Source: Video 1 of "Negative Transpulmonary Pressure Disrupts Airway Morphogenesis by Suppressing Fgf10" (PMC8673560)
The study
The authors remove lungs from CD1 mouse embryos at embryonic day 12.5, tie the trachea closed with a 10-0 suture, and culture the explants under different fluid pressures to test how the pressure difference across the airway wall affects airway development.

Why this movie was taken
It belongs to a pair of control movies checking tracheal closure. Lungs with open or sutured tracheae were placed on a membrane at an air-liquid interface and fluorescent beads 1 µm across were injected with a glass needle into the left and right distal-most buds. Imaging began immediately; all time-lapses were recorded within 15 min of injection. The file has no descriptive caption, so whether this lung's trachea is open or sutured is unsure. Single panel: grey is presumably transmitted light, red presumably the beads. 21 frames; the clock runs from 00:00 to 01:40, probably min:s, so about 5 s per frame. No scale bar is visible in the frames supplied.

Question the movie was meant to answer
Where are the injected beads, and do they move or stay in place over time?

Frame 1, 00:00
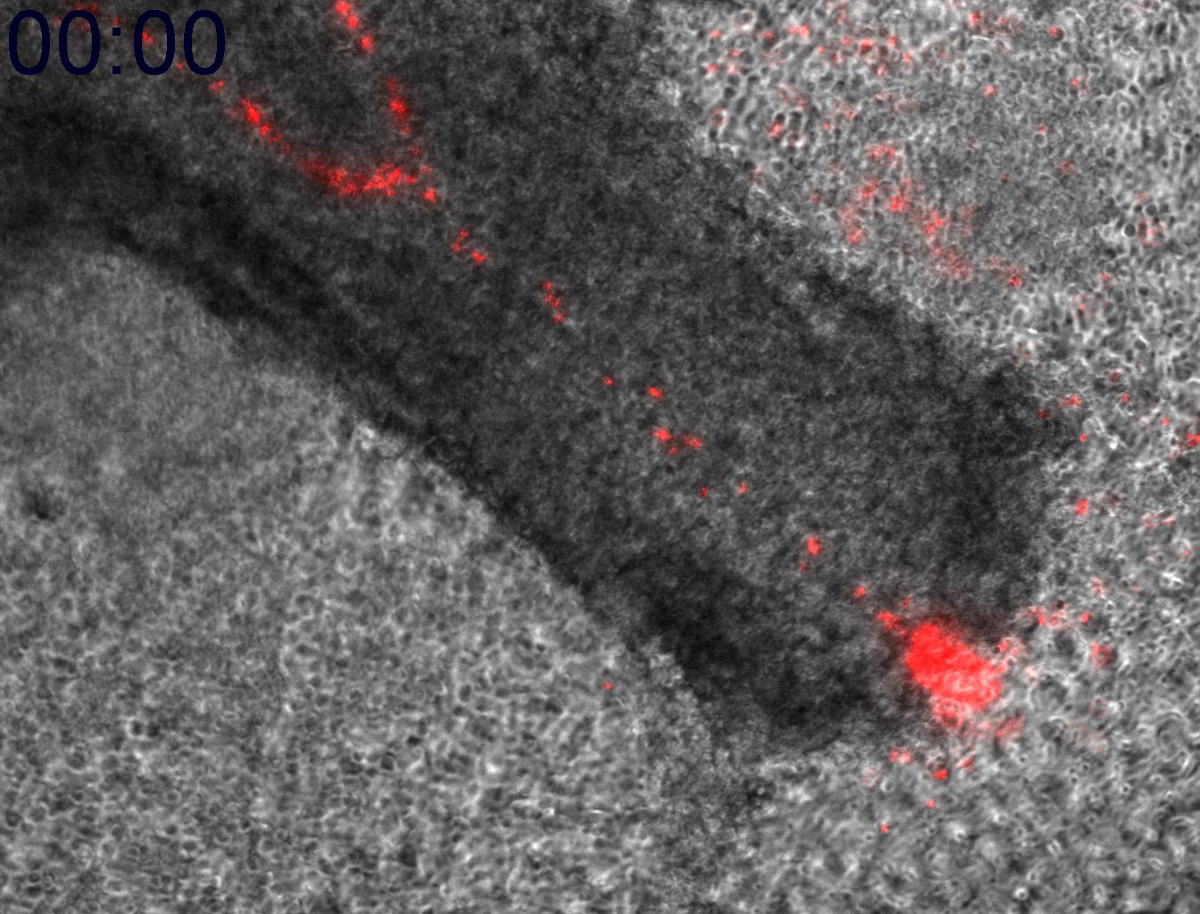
This is a mouse lung at embryonic day 12.5, when epithelial tubes still branch into the surrounding mesenchyme. In fetal lungs, the epithelium secretes chloride, water follows, and lung liquid drains forward through the airway (PMC9901166); resistance to that outflow keeps the lumen under pressure, which stretches the wall and influences branching. The 1 µm beads are passive tracers: an open trachea should let them leave, a tied one should hold them back.

The tissue in view is most likely the trachea, not a distal lobe. It is a straight trunk of nearly even width, without side buds, ending in a blunt, cut-looking face, and no knot crosses it, whereas the paired movie shows a suture tied across the tissue. Two bead-lined arms meet in a U or Y farther in, as the main bronchi would at the carina, with tissue between them. From there a sparse file of beads follows the trunk's midline, probably a narrow tracheal lumen, to a heap packed at the blunt end. Beads injected into the distal buds, which are out of view, have therefore probably already been carried up the trachea and out of its open end, driven by the injection or by pressure released afterwards. Loose beads lie on the membrane outside. A distal bud with a leaking puncture remains a less likely reading, and a single frame cannot show whether fluid is moving now.

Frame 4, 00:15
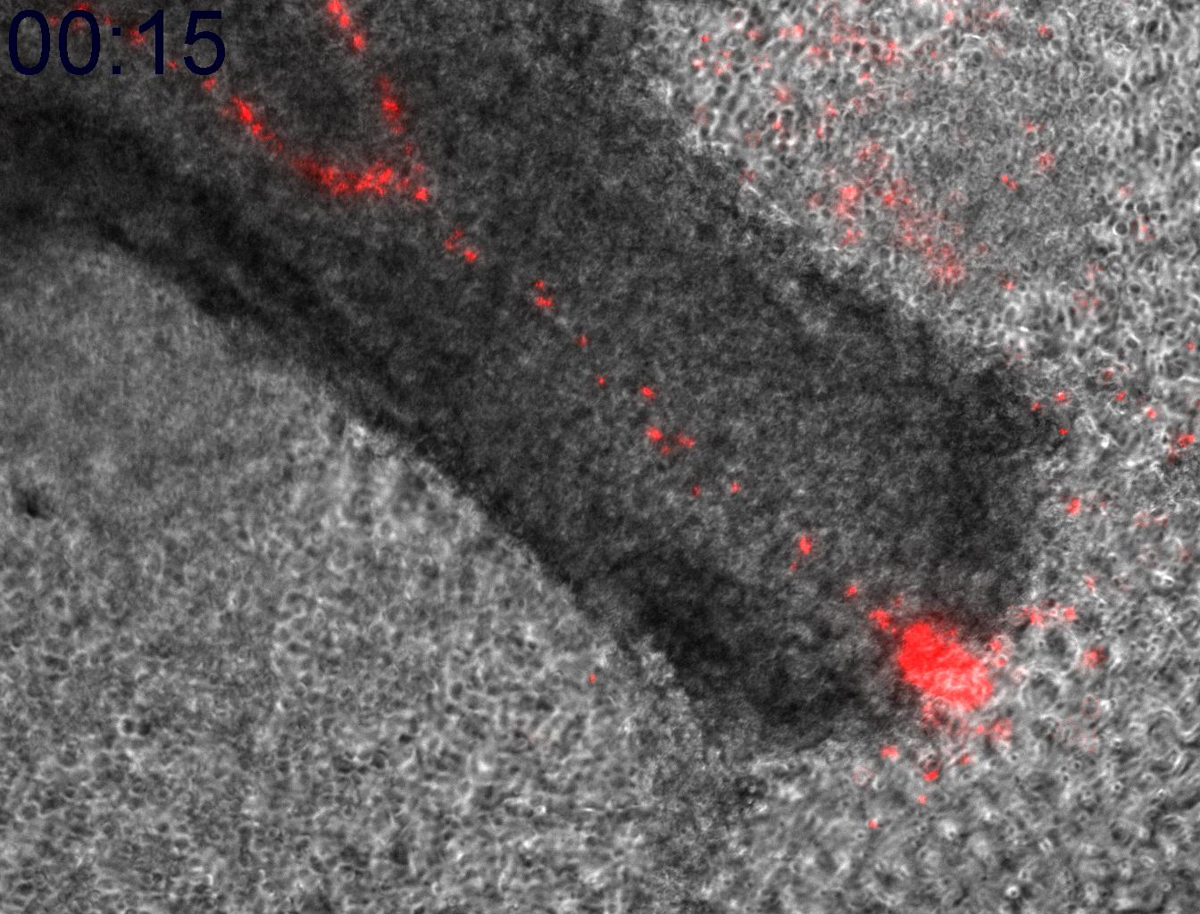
One bead is travelling outward along the presumed trachea. Midway along the file it leaves its group and advances roughly 30 µm in 15 s, about 2 µm/s (scale estimated from the 10-0 suture in the paired movie), toward the heap at the cut end, while its neighbours stay put. Brownian motion would carry a free 1 µm bead only a few micrometres in that time, so fluid is probably flowing toward the opening, the direction of drainage in an open trachea; sinking or sliding along the epithelium is possible. Motile cilia appear only later in lung development (PMC4493131), so ciliary transport is unlikely.

The heap, the rest of the file and the beads around the presumed carina hold their places relative to one another. They shift together with the tissue and the membrane, so this common displacement is stage drift, not transport. Many are probably stuck to the epithelium, so their stillness does not prove that the fluid is still. Beads outside the tissue jiggle independently in the thin surface liquid. One moving tracer shows an open path along part of the lumen, but not how much fluid leaves.

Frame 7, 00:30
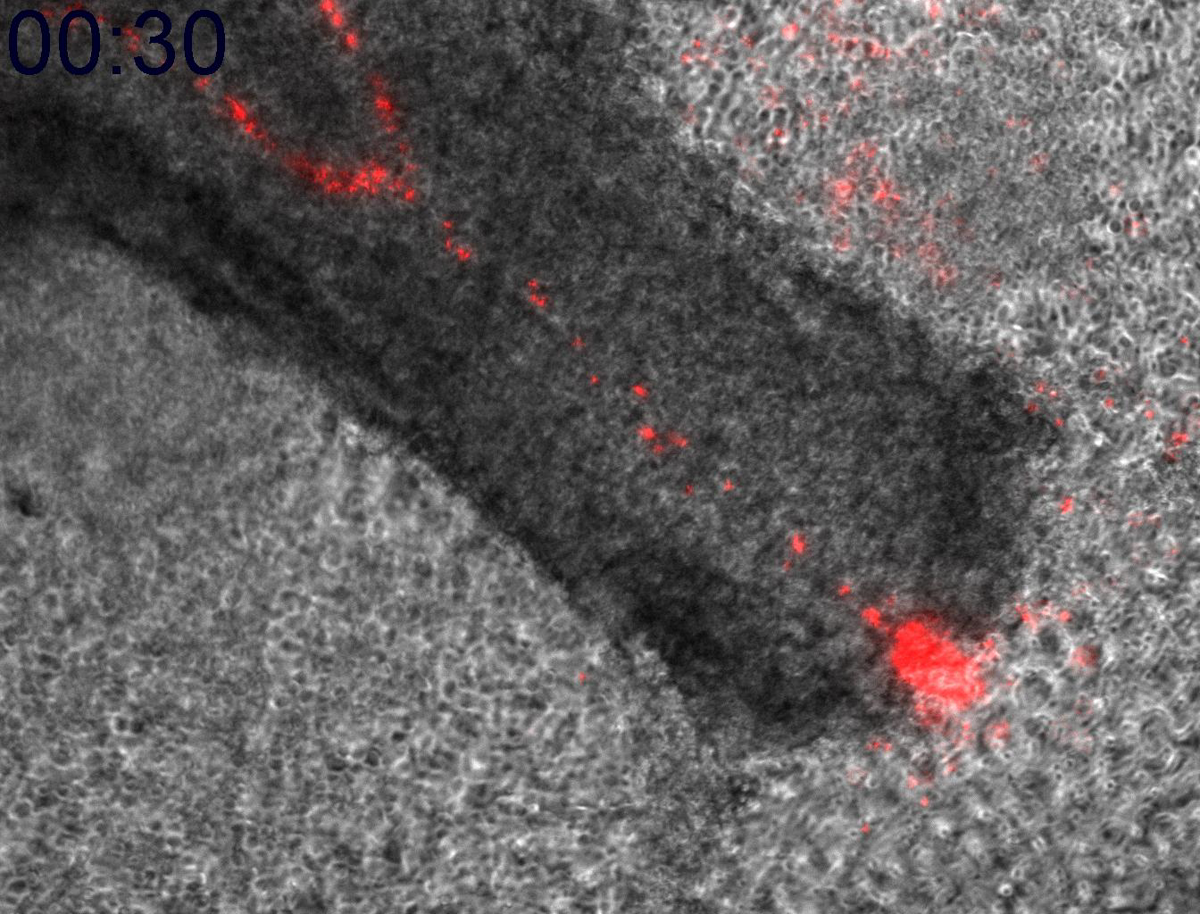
Outward transport pauses. The bead that had advanced along the presumed trachea now sits alone between two groups and moves only 2–3 µm over these 15 s, so the flow that carried it was brief, or the bead has touched the wall. The file, the beads at the presumed carina and the heap at the cut end keep their places, apart from one bead in the group nearest the carina that shifts a few micrometres back toward it, no more than Brownian motion would allow.

Outside the tissue, beads are mobile. Just beyond the cut end, a small clump splits into two spots and neighbouring beads rearrange, without a clear stream leaving the heap. Their steps, several micrometres each way without a shared direction, fit Brownian motion in the surface liquid. Embryonic lung fluid is hardly more viscous than water (PMC4493131), so free beads inside should jiggle similarly; the stillness there suggests that most are stuck to, or squeezed between, epithelial walls. Such beads could miss a slow flow, so the pause does not show that drainage has ended.

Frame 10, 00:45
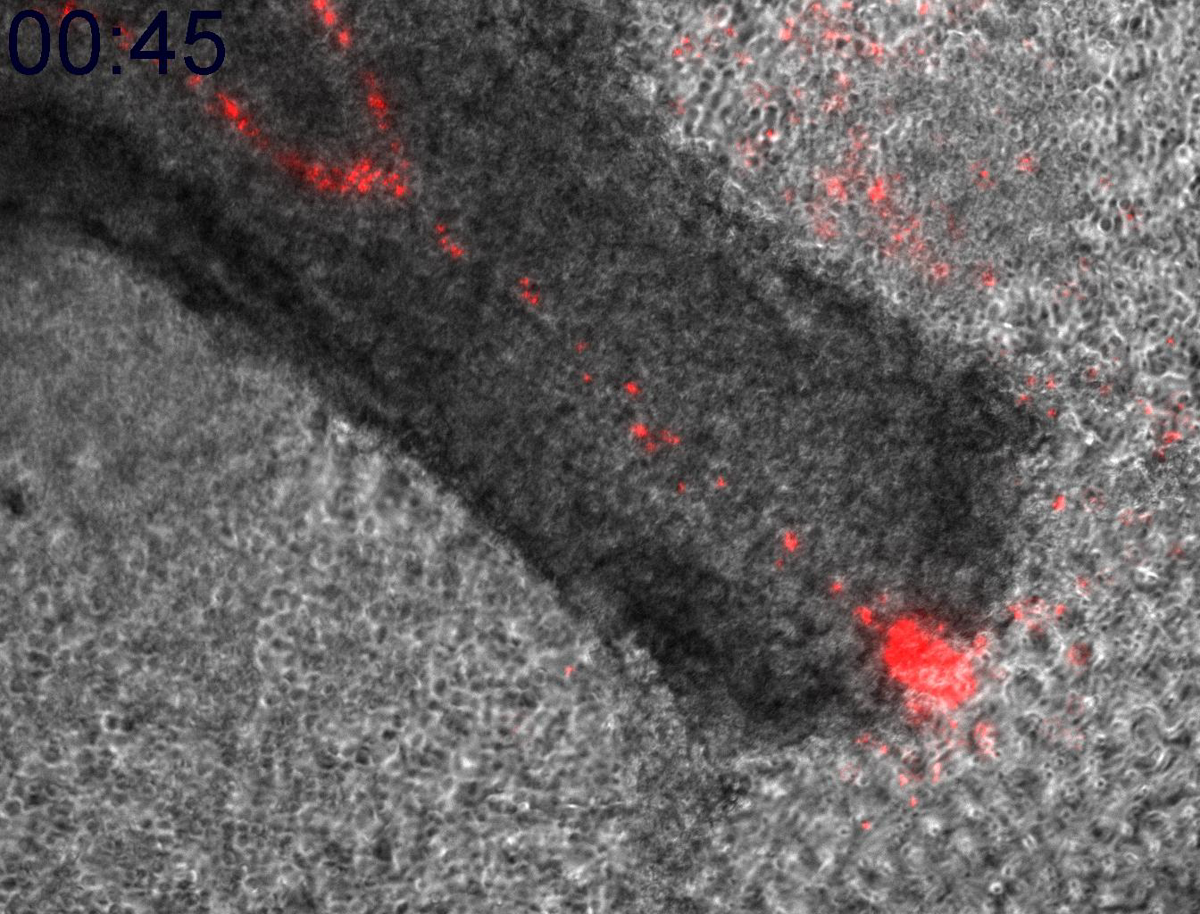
Outward movement resumes slowly inside the presumed trachea. The bead that had paused between two groups advances about 10 µm toward the cut end over these 15 s, in the same direction as before, and closes on the next bead ahead, while its neighbours only follow the common drift. Advance, pause and renewed advance suggest intermittent flow, or a bead that catches on the wall and frees itself. Airway contractions can push fluid up an open trachea in pulses (PMC4493131), but no narrowing of the wall is visible here, so that link is a guess.

The beads at the presumed carina, most of the file and the heap at the cut end remain in place, so there is no bulk movement of the beads already deposited. Beyond the end, a small clump spreads apart and nearby beads shift in different directions, as Brownian motion would produce, without a jet from the opening.

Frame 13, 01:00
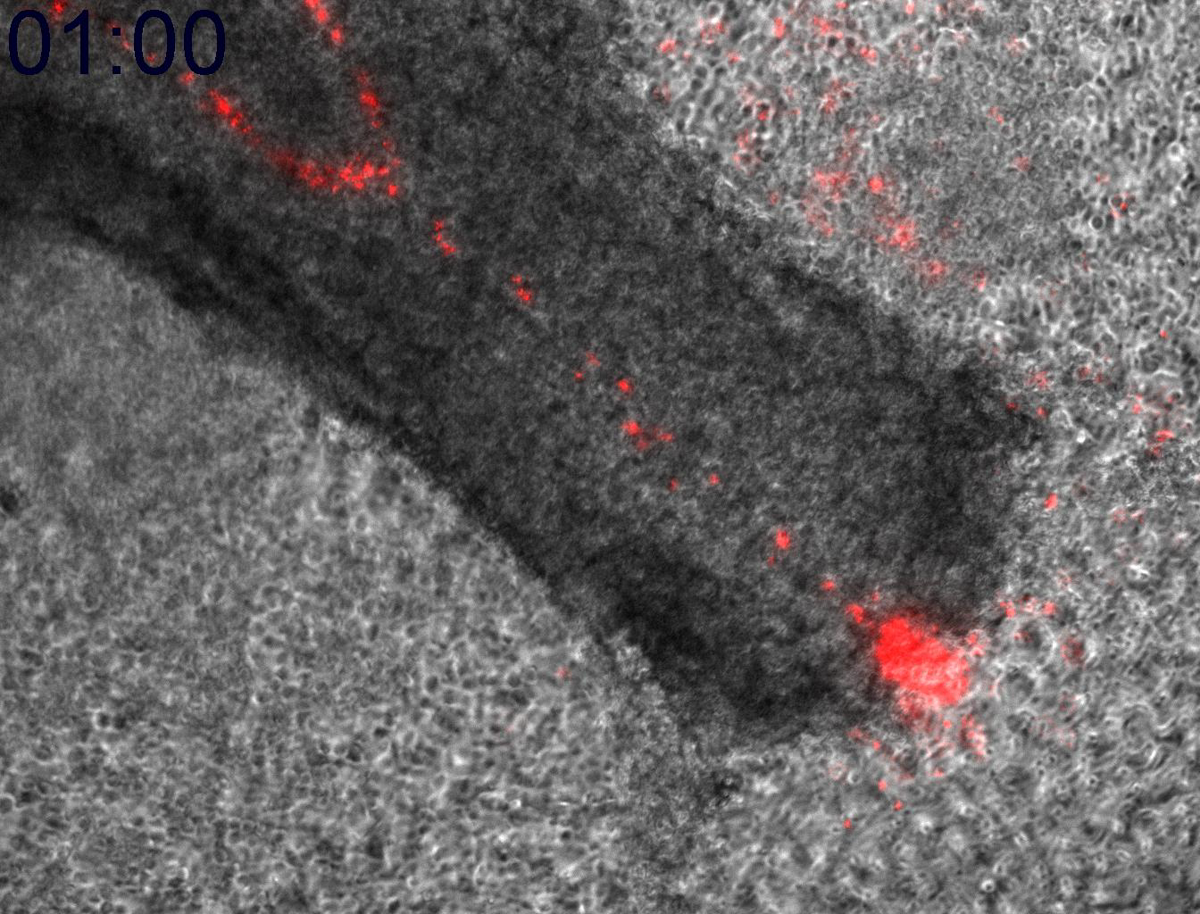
The bead in the presumed trachea now moves faster, covering about 20 µm in 15 s, and draws level with its neighbour on the side of the cut end. It keeps the same outward direction while that neighbour only follows the common drift. Such persistence argues against Brownian motion and favours a weak outward current, as expected if fluid can leave through an open trachea; settling along a sloping wall remains possible. At least this part of the lumen is open to bead movement, so the still beads close by are more likely stuck to epithelium or debris, or out of the flow.

Beyond the cut end, a few stray beads shift in roughly the same direction, mainly along the tissue edge. Taken with the other loose beads there, any shared drift is no larger than their random steps, so it gives no clear sign of a stream leaving the opening. The heap itself neither grows nor shrinks visibly, so few beads are reaching it.

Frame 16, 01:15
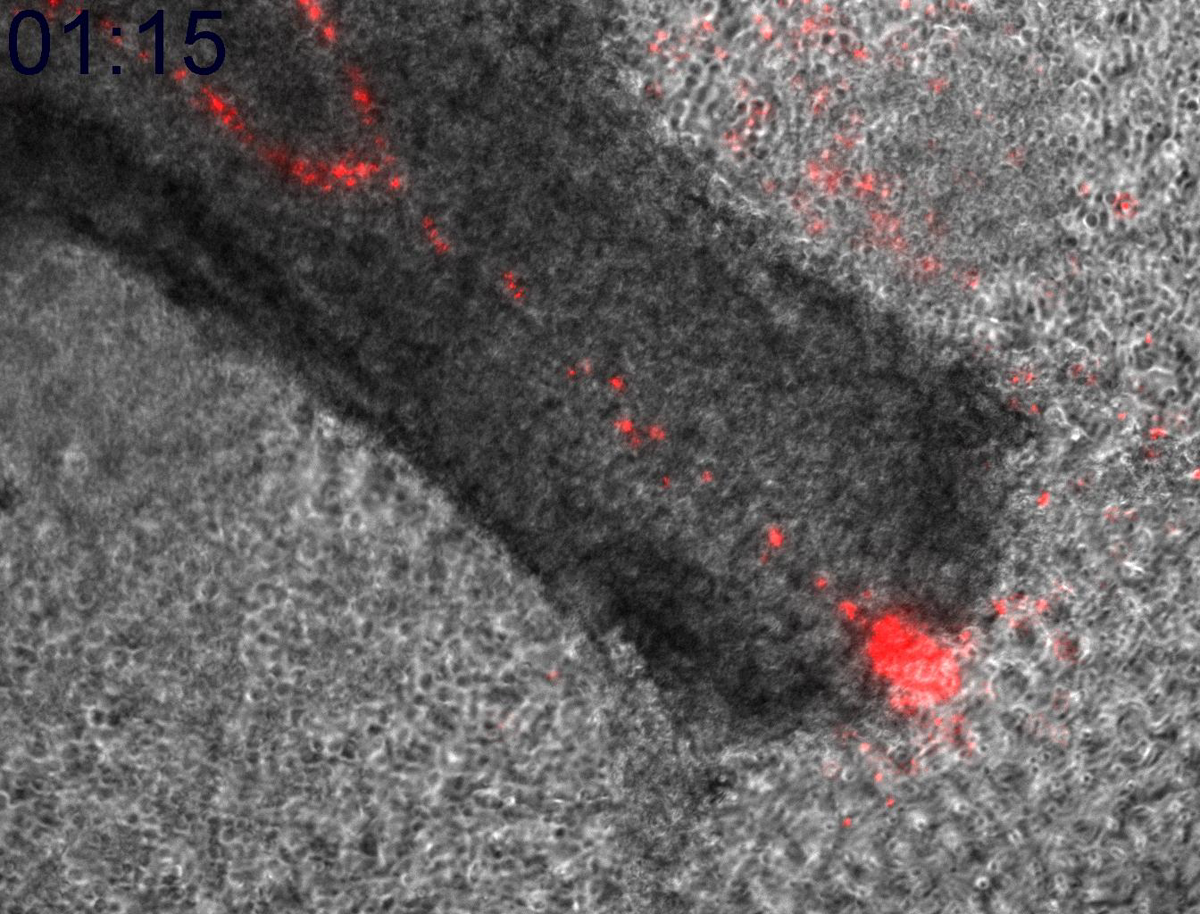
The outward-moving bead passes its neighbour and then stops. It gains only a few more micrometres toward the cut end by about 01:10, then holds still beside that neighbour, so the current has faded or the bead has stuck to the epithelium. In all it has travelled some 60–80 µm along the presumed trachea, all of its net movement toward the opening.

At the trachea-facing corner of the presumed carina, another bead shifts by about 7 µm, obliquely across the file. That is no more than Brownian motion allows over 15 s, so it suggests a loose bead in a slightly wider space, not the same current. The remaining file and both bead-lined arms stay in place.

Beyond the cut end, loose beads and a clump regroup while the heap stays intact. The strays share no direction, so diffusion in the surface liquid explains them better than a coherent current.

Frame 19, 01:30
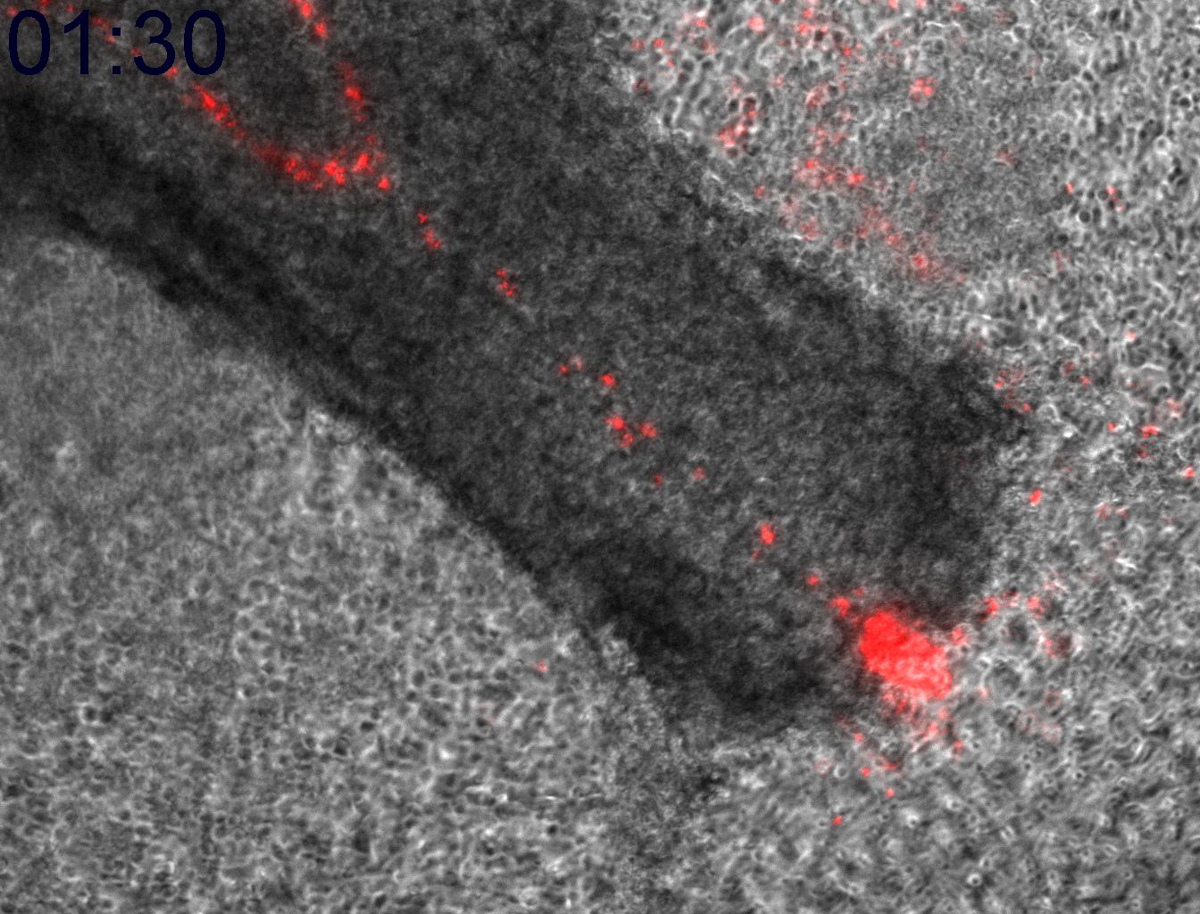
Transport inside the presumed trachea has stopped within what the beads can show: the bead that had travelled outward stays beside its neighbour, and the groups on either side keep their spacing while the whole tissue drifts. It may have stuck to the epithelium, or whatever pressure difference drove it may have been spent, so its halt does not mean that the tube has closed. At the trachea-facing corner of the presumed carina, the loose bead moves back toward where it was before its sideways shift, and beads just inside the corner gather more tightly. This is local wandering, not through-flow.

At the outer margin of the heap, beads rearrange into fainter, streaky patches while the core stays intact. The fringe holds about as much bead signal as at 01:15, so this is reshuffling in the surface liquid, with no net loss or fresh supply of beads. Strays beyond it move in differing directions, giving no sign of a jet from the opening.

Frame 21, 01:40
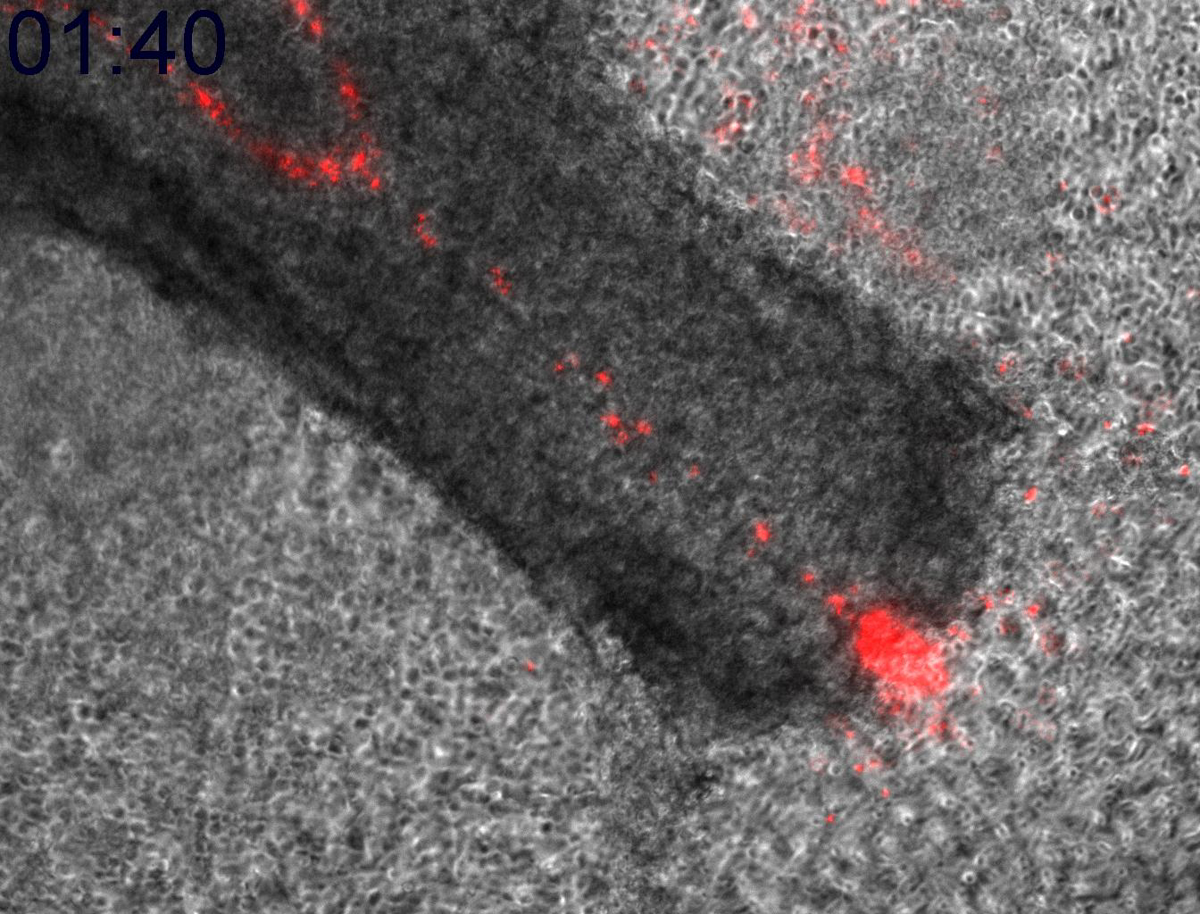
The presumed trachea ends the movie with almost no internal transport. The heap at the cut end, the midline file and most beads at the presumed carina move only with the common drift, and the bead that travelled outward stays beside its neighbour. The loose bead at the carina shifts only slightly, again local wandering.

Outside the tissue, beads keep rearranging: at the fringe, two close up below the heap while others gather into a clump. Brownian motion in the surface liquid is probably enough to explain this.

Over 100 s, beads line a path from the presumed carina to a heap at an untied cut end, one bead moved outward along it, and the heap did not grow measurably. This fits an open trachea through which most of the injected beads left before imaging, with a weak residual current fading during it. Most beads being stuck, or the cut end beginning to close, could also explain the final stillness; cut tracheae can seal in culture (PMC4493131). The stillness is therefore not evidence of a sutured trachea.

